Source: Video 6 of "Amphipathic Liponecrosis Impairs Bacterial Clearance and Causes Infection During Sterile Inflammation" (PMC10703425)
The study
The authors use patient samples, rodents, cultured macrophages and biochemical assays to ask how nonesterified fatty acids not bound to their carrier albumin affect immune cells and their handling of bacteria.

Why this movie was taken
It is one of a pair of live ATP recordings, this one with oleic acid (OA), the other with linoleic acid. J774A.1 macrophage-line cells are transfected with the FRET-based ATP sensor ATeam 1.03. High YFP fluorescence (yellow) goes with high ATP; rising CFP fluorescence (cyan) corresponds to lower ATP. OA with a coumarin-labelled tracer (white) is added after a 1 min baseline; the text gives 150 µM fatty acid for these experiments. Albumin (label "Alb") with an Alexa 647 tracer (purple) is added after 4 min of recording. Single panel; the grey background image is not explained. Images every 30 s; printed clock 00:00 to 08:30, read as min:s. Scale bar 10 µm.

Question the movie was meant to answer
Do the sensor signals and the OA-coumarin signal in the cells change after OA is added, and again after albumin is added, and if so when and where?

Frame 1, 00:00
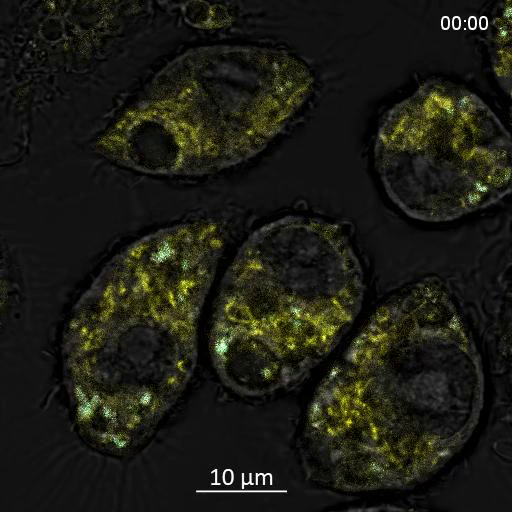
These J774A.1 macrophage-line cells make ATP by glycolysis and in mitochondria, and spend it on ion pumping, membrane ruffling, engulfment and killing of bacteria. ATeam 1.03 reports that supply: when ATP binds its bacterial ATP synthase ε subunit, the CFP and YFP ends draw together and energy passes from CFP to YFP. Unbound oleic acid can enter membranes and, in other work, depolarise mitochondria; albumin binds fatty acids and can draw them back out. The experiment asks whether OA lowers ATP, and whether albumin then changes that.

At baseline the cells appear energised and intact. YFP dominates the cytoplasm, while outlines are smooth and nuclei clearly bounded. The YFP signal forms threads and grains around dark nuclei and vacuoles, rather than the even fill expected of a freely cytosolic sensor. This resembles mitochondria, though the background does not say that the sensor was targeted there. The round vacuole in the spindle-shaped cell is probably a macropinosome or similar endocytic compartment.

Several cells already hold small CFP-rich clusters. They need not mean local ATP loss: acidic lysosomes could dim YFP more than CFP, or autofluorescence could contribute. Later CFP rises must be judged against these clusters, and against possible coumarin overlap. No clear OA-coumarin or albumin signal is present yet.

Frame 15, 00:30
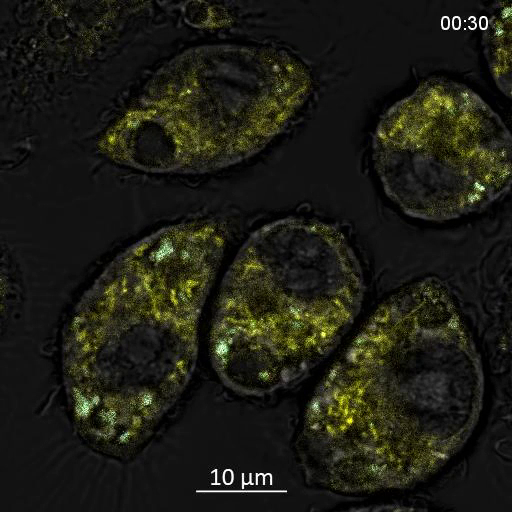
The macrophages are still energised and resting before OA arrives, so this interval shows how much the sensor signal varies without treatment. YFP still dominates the cytoplasm of every cell, and no cell shows a general shift toward CFP that would suggest falling ATP. In the right and lower-right cells YFP even rises by about a fifth while CFP barely changes. A small change of focal level explains that better than an ATP gain, because the lower-right cell's nuclear profile narrows too.

Inside, the organelles keep moving: YFP-bright threads rearrange within 30 s, and a small loop in the middle cell is no longer visible. Mitochondria carried along microtubules could do this, as could drift through the focal plane. The fine surface projections also change a little while the cell outlines hold, as expected of a live, actin-driven cortex.

The CFP-rich clusters stay in nearly the same places, some slightly brighter. Their persistence before any fatty acid suggests standing compartments, perhaps lysosomes, rather than a passing ATP dip. An OA effect on the sensor would therefore have to exceed roughly a 20% swing in YFP, or spread CFP beyond these clusters.

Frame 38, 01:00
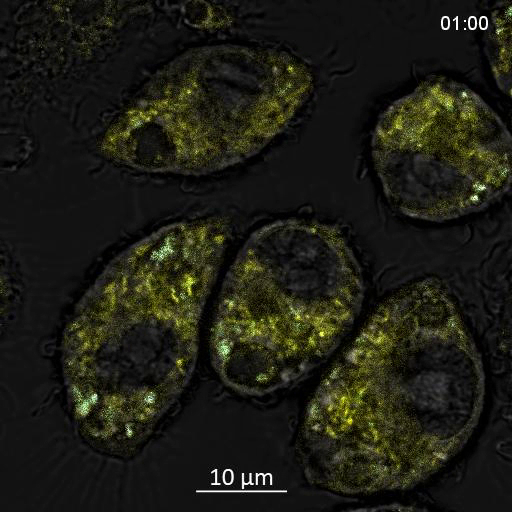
The macrophages reach the end of the baseline minute still energised, with no clear sign that OA has reached them. YFP still dominates every cytoplasm, and no cell shifts as a whole toward CFP. No coumarin signal clearly outlines membranes or fills new compartments. A few existing clusters look slightly paler, but that is too little to call uptake.

The CFP-rich clusters are less fixed than the last note suggested. In the left cell, the one around a small vacuole at the lower end fades while its neighbours persist, and the cluster beside the middle cell's vacuole also weakens. Vesicles moving through the thin focal plane would explain this better than local ATP recovery, since the surrounding cytoplasm does not change. YFP-bright threads in the left cell regroup into a few short, bright segments, again probably organelle movement.

Fine surface projections shift, including a thin process beyond the spindle-shaped cell's tip, while cell bodies hold their shape. Such local turnover is therefore normal here before OA acts.

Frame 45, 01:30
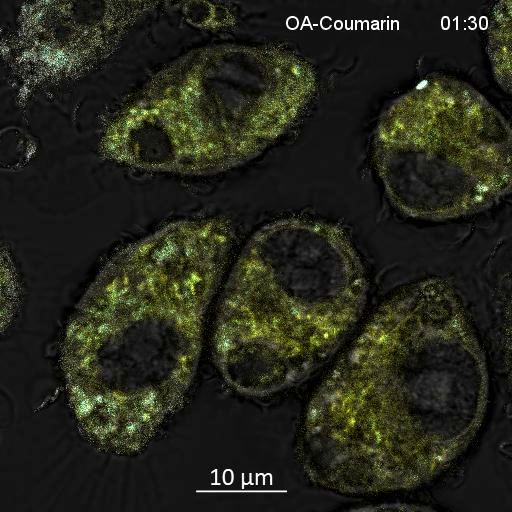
Oleic acid has now reached the macrophages and is entering them within 30 s, unevenly. Speckled OA-coumarin signal appears most strongly in the cell at the upper left and its neighbour at the left edge, then more weakly over the left cell and the spindle-shaped cell. The middle, right and lower-right cells gain hardly more than the surrounding medium. Since neighbours on one side lead, the fatty acid probably spreads from where it was added, though cells may also differ in uptake. A compact, bright deposit on the right cell's surface may be an OA aggregate.

The tracer spreads through cytoplasm while nuclei and the spindle cell's vacuole stay dark. This fits fatty acid crossing the plasma membrane and partitioning into internal membranes, more than bulk fluid uptake.

CFP-like signal also rises beyond the old clusters in the left and spindle cells, exceeding baseline variation. Falling ATP should lower YFP at the same time, yet YFP rises too, by about 30% in the spindle cell. The upper-left cell, which had almost no sensor signal at baseline, gains both. Coumarin therefore probably spills into both sensor channels, and an early ATP fall cannot be read from this rise. Cell outlines stay intact.

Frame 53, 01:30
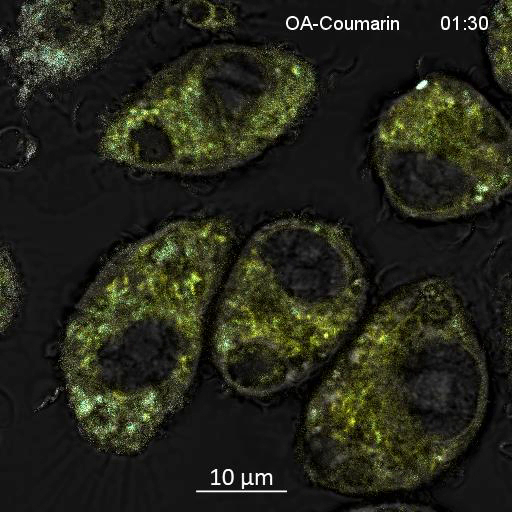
The macrophages show no further response here because the clock is still at 01:30: this is the same recorded time point, so no biological time has passed. The stillness of the threads, clusters and surface projections therefore does not mean that OA has stopped organelle movement or uptake.

A closer look keeps the contrast between cells. The middle and lower-right macrophages carry pale grains near their facing edges, and the middle cell has a faint pale rim, but the same grains and rim were present before OA, and the grains are hardly brighter now. They belong to the grey background image or to standing vesicles, and do not show OA-coumarin arriving at these membranes. YFP still dominates the interior of both cells, so there is neither clear uptake nor a cell-wide fall in ATP in them yet. The next time point must show whether these cells follow their more heavily labelled neighbours.

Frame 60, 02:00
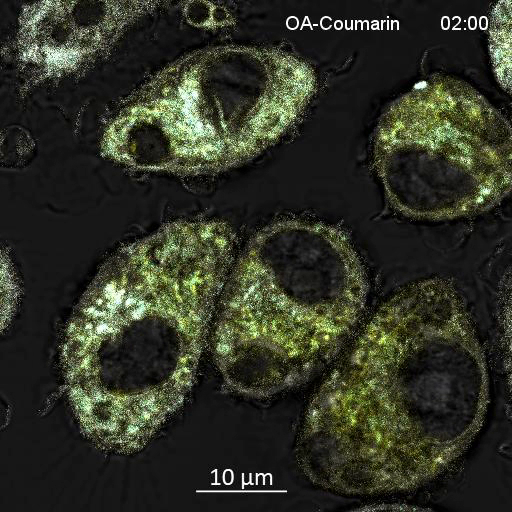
The macrophages are taking up oleic acid quickly, and it is now gathering on internal membranes. In the spindle-shaped cell, OA-coumarin fills the cytoplasm and is strongest beside the nucleus. A thin labelled line crosses the nuclear area, probably a fold of the nuclear envelope. With the nucleus and vacuole still dark, this points to ER and perhaps Golgi membranes; acyl-CoA synthetases that trap fatty acids sit on the ER and other organelles (PMC3467455). The left cell builds a new bright patch beside its nucleus.

The middle and right cells now follow more weakly, while the lower-right cell lags. A cell at the far right edge has also loaded sharply, so my earlier idea of spread from one side looks weak; differences in uptake fit better.

CFP-like signal rises too, but the spindle cell brightens overall instead of trading YFP for CFP, and the sensor-poor cells at the left gain CFP-like signal as well. Much of the gain is therefore coumarin. Sensor-rich cytoplasm gains more CFP-like signal for the same amount of tracer, which leaves room for an ATP fall, although a display cutoff in the dim cells could do the same. YFP-bright threads persist in the left cell, and outlines hold, though a small rounded protrusion is clearer beneath the spindle cell.

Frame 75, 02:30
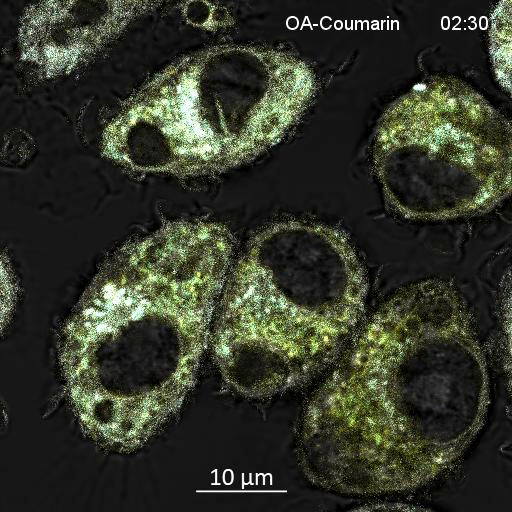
The macrophages keep loading oleic acid, and most of the gain is now beside the nucleus. In the left cell the labelled granules next to the nucleus thicken into a nearly continuous cluster, the spindle cell's perinuclear patch broadens, and the middle and right cells build similar patches. Repetition across cells favours trafficking to a shared membrane hub, probably Golgi and nearby ER or endosomes; early lipid storage is also possible. The lower-right cell still holds least but keeps gaining, so uptake remains uneven.

The case for an ATP fall is not strengthened. The left cell's YFP-bright threads stand out less as its cytoplasm pales, but YFP there stays above its level before OA. The threads are being submerged in diffuse signal, and coumarin brings its brightest places to the limit of the display, which by itself washes YFP out. Across whole cells YFP falls by no more than about a tenth in this interval. The left cell's lower vacuole also becomes sharper, which could reflect a focus shift or vacuole movement. Cell outlines and dark nuclei hold, with no visible sign of rupture.

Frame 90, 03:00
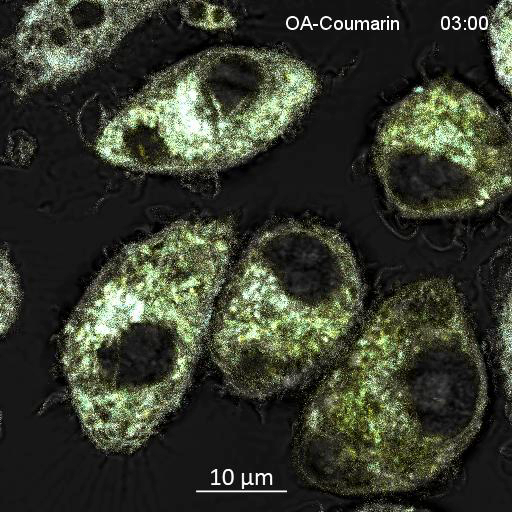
The macrophages go on accumulating oleic acid, including the slowest cell: the lower-right cell, which has gained a little at each time point since 02:00, now shows tracer grains through its central cytoplasm while keeping its YFP. Its gain is still only about a third of the left cell's. The right cell's patch spreads over most of the cytoplasm above its nucleus, and the middle cell's perinuclear patch brightens. All cells thus take up OA, but to very different extents. The deposit on the right cell's surface shrinks to a small remnant, either absorbed or dispersed, or left behind by a change of focus.

Nuclear profiles shrink by roughly 15–35% in all five main cells at once, and vacuoles fade in the left and middle cells, so a focal shift is likelier than simultaneous nuclear shrinkage or vacuole fusion. The broad paling still allows an ATP fall, but coumarin remains a strong alternative, and whole-cell YFP does not drop.

Thin loops stand out more beneath the spindle and right cells. They could be ruffles or early blebs, as a strained membrane–cortex attachment might produce, or projections newly in focus. Cytoplasmic signal stays within the cell bodies, with no sign of rupture.

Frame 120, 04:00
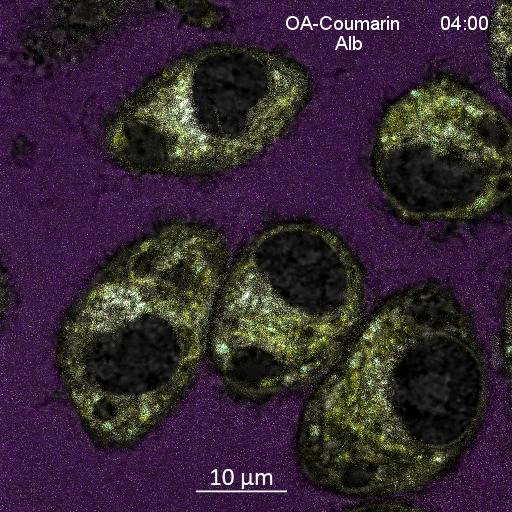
Albumin has reached the macrophages and is pulling the oleic acid tracer back out of them. Through 03:30 the cells stayed heavily loaded, and uptake had nearly levelled off. By 04:00 albumin fills the medium, each main cell has lost roughly two thirds or more of its OA-coumarin, and tracer speckle appears in the medium, as expected if albumin now carries it outside. Albumin can act from outside: it binds free OA, and internal OA then flips outward across the membrane to follow the gradient. In endothelial cells albumin likewise reversed uptake of unbound linoleic acid (PMC9045865). Perinuclear patches lose at least half but remain, perhaps OA on deeper membranes or already esterified.

CFP-like signal falls with the tracer, leaving YFP dominant. This is not clear ATP recovery, because YFP falls as well, by about 30% from 03:30 and below its level before OA. Coumarin leaving both channels explains the paired fall. A focal shift also contributes, since nuclear profiles widen by 40% or more and vacuoles reappear together; this supports the earlier doubt about nuclear shrinkage.

Albumin is excluded from the cytoplasm and vacuoles, so plasma membranes remain tight to protein and the vacuoles are not visibly open to the medium.

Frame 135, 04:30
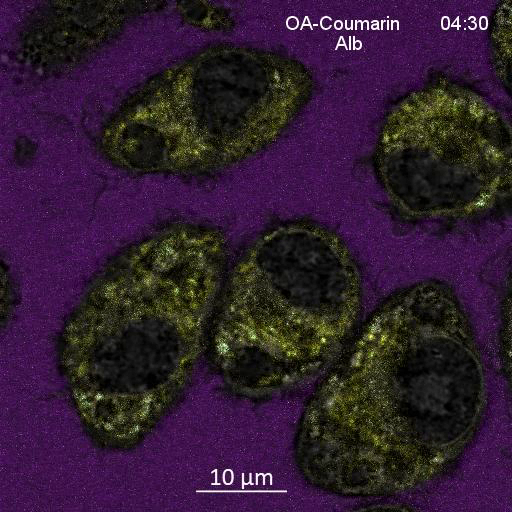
Albumin keeps drawing oleic acid out of the macrophages, and the deep pool is now leaving too. The perinuclear patches that were still bright in the spindle, left and middle cells at 04:00 have lost about 95% of their tracer 30 s later, while the albumin signal outside has strengthened and the tracer speckle in the medium has thinned. Loss this quick suggests that most of the tracer was still free and exchangeable, moving between internal membranes and the plasma membrane. It argues against my suggestion that these patches were largely esterified, because stored lipid would first need hydrolysis. Whether unlabelled OA leaves equally fast is not shown.

Small pale clusters remain, including one beside the middle cell's vacuole, where a cluster sat before OA. They could be the standing compartments or trapped OA.

With coumarin nearly gone, the sensor can be read more cleanly. CFP is back near its level before OA, but YFP stands about 30% below it in all five main cells. A fall in ATP should raise CFP as YFP drops, so this uniform dimming shows neither a lasting ATP loss nor a recovery; bleaching or focus could cause it. A YFP-bright spot at the spindle cell's vacuole is probably cytoplasm overlying or folding into it. Albumin still stays out of the cells.

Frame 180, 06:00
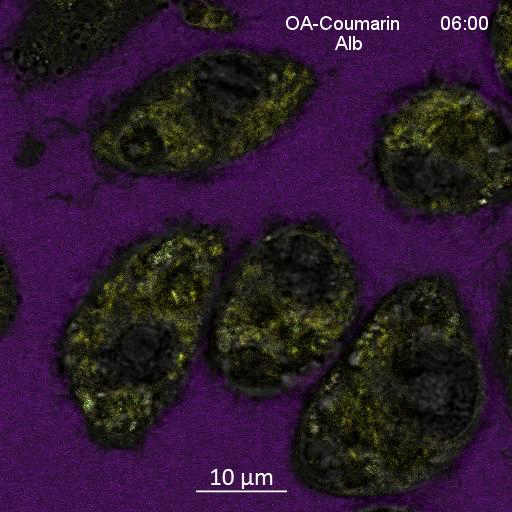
The macrophages have entered a slower phase: albumin has removed most of the exchangeable oleic acid, and little more leaves. The remaining diffuse pale haze falls mainly by 05:00, then changes little. The middle cell's cluster beside its vacuole also fades, while clusters at both ends of the left cell persist. These may be the standing compartments or a slowly exchanging OA pool.

YFP still dominates relative to CFP-like signal, but it is drifting down: by under a tenth in the spindle and left cells since 04:30, and by a fifth or more in the others. CFP does not rise in exchange, so this is neither ATP recovery nor a clear ATP fall. The left cell's short YFP-bright segments regain their contrast against the cytoplasm, as expected when the tracer that had veiled them leaves. Several nuclei look smaller or blurred together while the spindle cell's tips extend, suggesting a plane nearer the spread base, although slight spreading is possible.

In the spindle cell's vacuole, the spot becomes a ring-like body, so an internal vesicle or infolding fits better than overlying cytoplasm. Albumin remains outside, showing that plasma membranes still exclude protein.

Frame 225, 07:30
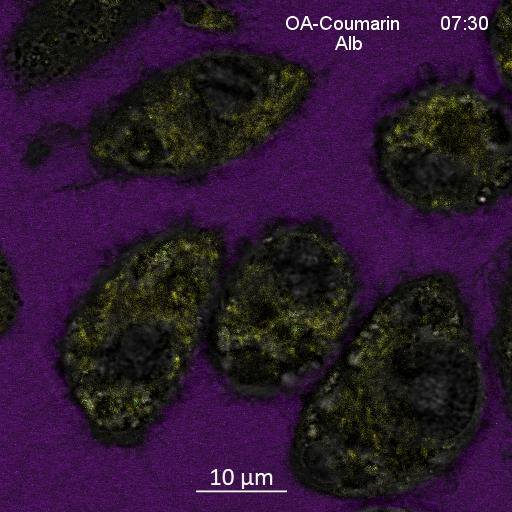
The macrophages remain largely depleted of exchangeable oleic acid, with no clear late change in ATP. YFP dims by a further sixth to a quarter and CFP-like signal does not rise in exchange, so bleaching or a focal shift explains this better than falling ATP. Nothing here supports a late ATP recovery either.

The left cell's upper cluster, which had persisted, fades gradually into scattered grains, and its short YFP-bright segments disperse early. Slow OA loss could explain the cluster, but vesicle movement or bleaching could too.

The spindle cell's round vacuole becomes irregular by 06:30 and is partly occupied by grains and YFP signal. It may be shrinking or deforming, or a different level of it is in view. Beside it, a wavy process becomes a straighter, thin one, as a filopodium or tensed retraction fibre would. In the right cell, a bright granule near the nucleus now sits within a dark ring. It lies where CFP-rich clusters sat before OA, on the opposite side from the vanished surface deposit, so it is probably a standing vesicle; the ring could be a surrounding vacuole, though defocus could mimic one. Albumin still stays out of the cytoplasm, so plasma membranes remain intact.

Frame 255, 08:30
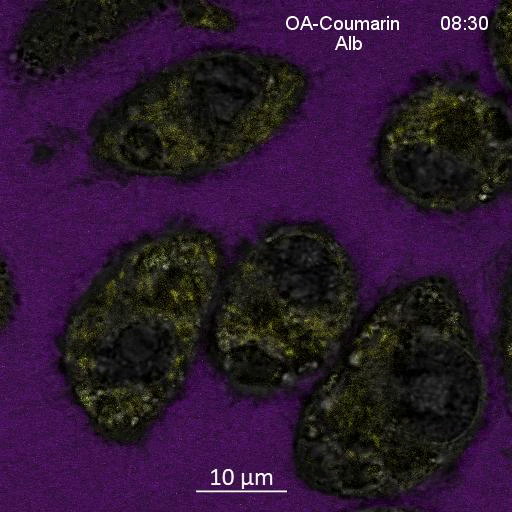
The macrophages end the recording close to a steady state: albumin has taken most of the exchangeable oleic acid, and neither a return of OA-coumarin nor a reciprocal shift from YFP to CFP is evident. YFP has dimmed to between a third and a half of its level before OA. Without any CFP gain this does not look like ATP collapse, but such dim sensor signal cannot show recovery either; bleaching, focus or loss of sensor remain possible.

Most of the structural change comes at 08:00, when several nuclei widen with sharper rims, the middle cell's lower vacuole clears and the spindle cell's thin process fades. Together these fit a higher focal plane. The spindle cell's vacuole is round again, with its inner body weakening by 08:30, so its earlier irregular shape was probably another level rather than shrinkage. Likewise, the dark ring around the right cell's granule weakens, favouring defocus over a surrounding vacuole.

The left cell's upper cluster is still there as pale grains, which weakens slow OA loss as the reason for its fading. Albumin remains outside cytoplasm and vacuoles, so within these minutes the plasma membranes have kept excluding protein.

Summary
Macrophages spend ATP on ion pumping, ruffling and engulfment; unbound oleic acid (OA) can enter their membranes, while albumin can bind it outside and draw it back out. Through 01:00 the cells appeared energised, with YFP dominating the cytoplasm and a few CFP-rich clusters already present. By 01:30 OA-coumarin had entered them unevenly. It then built up, especially beside the nucleus, and nearly levelled off by 03:00–03:30, with the lower-right cell gaining least. CFP-like signal rose at the same time, but it and YFP also rose in cells with almost no sensor, so coumarin light contributes to both.

Albumin filled the medium at 04:00. The main cells lost roughly two thirds of their OA-coumarin by then, and about 95% of the tracer in their perinuclear patches by 04:30. Loss then slowed, leaving a few clusters. YFP fell along with CFP-like signal, to about 70% of its level before OA at 04:30, and drifted down to between a third and a half by 08:30. Albumin stayed outside the cytoplasm throughout, so plasma membranes still excluded protein. Apparent nuclear and vacuole changes mostly followed focus.

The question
The movie answers partly. OA-coumarin clearly changes: it appears in the cells by 01:30, is highest around the nucleus at 03:00–03:30, drops by 04:00 when albumin arrives, and has mostly left by 04:30. The sensor display changes over the same period: CFP-like signal spreads through the cytoplasm from 01:30, most in the spindle and left cells, then recedes at 04:00–04:30. This does not prove that ATP fell and recovered. A FRET change should move YFP and CFP in opposite directions, but here both rise as OA enters and both fall as it leaves, including in sensor-poor cells. In the paired linoleic acid movie, sensor-free medium carries CFP-like signal when albumin draws the tracer out. Sensor-rich cytoplasm does gain more CFP-like signal for the same tracer, so an ATP fall remains possible. Separated ratio measurements with unlabelled OA, and tracer on cells without sensor, would be needed.

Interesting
First, OA-coumarin gathers beside the nucleus, yet albumin removes most of it within about a minute. This suggests a free, exchangeable pool on Golgi or ER membranes rather than stored lipid. I am fairly sure of the rapid loss of tracer, less of its location or of whether native OA behaves alike. Organelle markers, lipid extraction and an acyl-CoA synthetase inhibitor would test this.

Second, neighbouring cells load to different extents: even when uptake levels off, the lower-right cell has gained less than half as much as the left and spindle cells. Membrane composition or fatty acid handling might differ. The difference is clear, its cause unknown. In the companion JC-1 movie, OA also depolarised mitochondria strongly in some cells and little in others. Measuring uptake and membrane potential in the same cells, alongside CD36 and sensor expression, would show whether they are linked.

Third, once the tracer has gone, YFP remains about 30% below its starting level in all five main cells and keeps fading without any gain in CFP. Bleaching is the simplest reason, though YFP did not fade during the first minute; acidification of the cytosol, which can dim YFP, or sensor loss are alternatives. I have low confidence in any of them. Vehicle and albumin-only controls under the same illumination, with a pH sensor, would tell.

